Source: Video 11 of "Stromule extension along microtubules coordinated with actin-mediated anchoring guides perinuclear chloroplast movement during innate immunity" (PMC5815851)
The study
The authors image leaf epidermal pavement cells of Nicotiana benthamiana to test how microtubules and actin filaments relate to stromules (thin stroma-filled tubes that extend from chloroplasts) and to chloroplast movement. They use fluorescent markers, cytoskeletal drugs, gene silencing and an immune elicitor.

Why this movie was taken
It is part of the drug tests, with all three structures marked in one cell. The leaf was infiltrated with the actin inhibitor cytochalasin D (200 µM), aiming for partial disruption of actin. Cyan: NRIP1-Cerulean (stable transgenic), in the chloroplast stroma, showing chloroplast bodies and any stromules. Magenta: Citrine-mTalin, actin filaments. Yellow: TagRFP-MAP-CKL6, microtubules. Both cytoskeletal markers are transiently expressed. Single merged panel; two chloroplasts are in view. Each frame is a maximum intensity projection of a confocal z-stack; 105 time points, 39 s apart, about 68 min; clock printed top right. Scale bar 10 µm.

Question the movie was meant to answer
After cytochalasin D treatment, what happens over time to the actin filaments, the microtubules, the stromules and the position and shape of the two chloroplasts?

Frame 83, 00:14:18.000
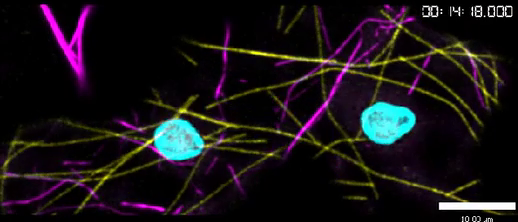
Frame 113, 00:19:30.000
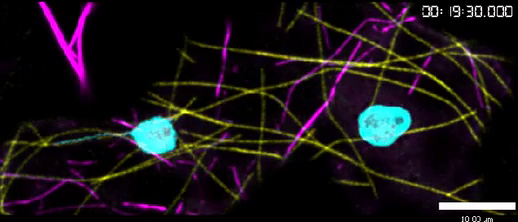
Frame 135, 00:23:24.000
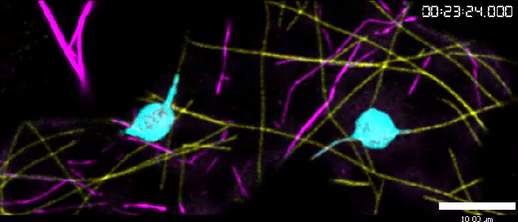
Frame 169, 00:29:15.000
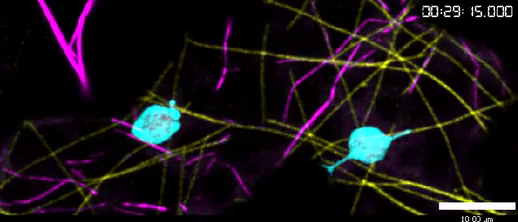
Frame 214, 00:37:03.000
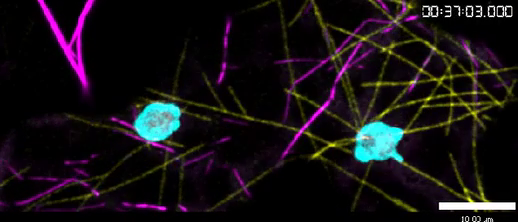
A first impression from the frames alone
One chloroplast extends stromules in opposite directions along what looks like a single microtubule line. Seen: by 20:48 stroma runs out on one side along a microtubule crossing the body, and by 22:45 a second tube runs out on the opposite flank along the same line, with a faint filament visible through the body. Known: a single microtubule is polar, so a single type of one-way motor should not pull both ways on it. Inference: the line may be an antiparallel bundle, both plus- and minus-end-directed attachments may act, or one tube may be a passive tether drawn out as the body moves. The rounder chloroplast shows a similar opposed pair at 16:54-18:12, so the geometry recurs.

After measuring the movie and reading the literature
Chloroplast tubes mostly run to microtubule minus ends
A chloroplast put out two opposite tubes along one newly grown microtubule: the long fast one ran to the microtubule's fixed (minus) end and stopped there, while the other only crept a little toward the growing (plus) end.

What is missing comes first. No plus-end marker, motor silencing or blinded scoring exists in these files, so the cause is untested, and track direction is read from how microtubule ends grow and shrink.

Two tubes do leave this chloroplast in opposite directions along one yellow line, and fixed landmarks do not move. The authors saw it too: the figure made from this movie marks both tubes at 23 minutes, and Figure 1B reports bidirectional extension along a microtubule. The geometry is not new.

What the movie adds is the direction of the track, because this microtubule is watched from birth. A short spur appears between frames 65 and 69. Its left end then stays still, while its right end grows under the chloroplast, emerges and advances at 3.0 µm/min. A growing end is normally the plus end, so minus is left. One birth, one growing tip and no step in signal during the event argue against an antiparallel bundle, although a filament hidden under the saturated chloroplast cannot be excluded.

The left tube runs toward the minus end at about 3 µm/min, stops where the microtubule stops, and stays pinned by its tip even when its shaft lifts off. The right tip moves only about 1 µm in about 4 minutes while the body withdraws. It is neither a stationary tether nor a matching pull. One fast minus-ward pull plus a slow beak would do.

In all, 5 of 5 fast extensions with a readable track in this movie are minus-ward: three clean, two with overlapping microtubules. They come from two chloroplasts in one drug-treated view and are not independent, so this is a lead. In Video 2, two extensions look minus-ward by eye. Against it, one side branch there rests at a microtubule end that then shortens, which suggests a plus end. The slow right tube is also plus-ward. So tubes are not confined to minus ends; only the fast runs counted here share a direction. Short beaks and stubs were not scored.

None of the source passages, figures or the reporting form that I opened relates direction to polarity. Later papers name KIS1, a class-XIV kinesin, as needed for stromules, and plant kinesins of this family walk to minus ends. The reading fits, but the KIS1 paper is not in the open collection and may already make the point.

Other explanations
1. Antiparallel bundle: 0.15. For: a filament under the saturated body could be missed; left-segment signal is not bright enough to count filaments. Against: one birth, one growing tip, no step during the event, earlier overlapping microtubule gone by f84.
2. Right tube a passive tether with stationary tip: 0.15. For: body's right edge withdraws, and after f155 the body has shifted with the tip near x 412-416. Against: the right tip advances about 1 µm after f133 with landmarks still. A mixture fits best.
3. Two-way active pulling by plus- and minus-directed motors: 0.2 (overlaps with the creep above). For: the right tip advances; the Video 2 branch sits at a likely plus end. Against: about 0.3 versus 3 µm/min here.
4. The left tip stops at an actin or ER anchor that lies at the microtubule's end: 0.2 as the reason for the stop. For: the paper argues for actin anchors. Against: no magenta filament visible at that point; ER not labelled.
5. Drift or display artefact: <0.03.

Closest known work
Nearest opened: PMC5815851 (source): same opposed stromules and bidirectional extension along a microtubule. Left as new: polarity of the track, the stop at the fixed end, and the speed difference of the two tubes.
PMC13524073 (passages opened): calls KIS1 a class-XIV kinesin crucial in this system; no polarity in the passages read.
PMC12608775 (passages opened): KIS1 needed for stromules in immunity, actin-binding domain.
PMC10599616 (Meier 2023, KIS1): tried, not in the open collection. Whether it measured extension against polarity is unchecked; main risk to novelty.
PMC7921805 (passages opened): kinesin-14 KCHs are minus-end-directed, modelled in a tug-of-war on sperm cells; different cargo.
PMC5852081 (abstract only): rice KCH2 is a processive minus-end-directed motor. PMC5216134 (abstract only): a fungal kinesin-14 that can go either way. PMC5498514 (one passage opened): stromules near nuclei; no polarity there.

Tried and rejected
EB1 comets in Video 2: label coats microtubules, no usable comets. Automatic right-tip fit (f118-129) and automatic left-end fit of the late microtubule in a check: rejected as crossing contamination; frames and kymographs used. Automatic tips at f155 and later in a check are unreliable where the body moved off the path. Antiparallel bundle tested by end dynamics and signal steps: not supported. Same filament for the rounder chloroplast's pair: not established. KIS1 paper: not openable.

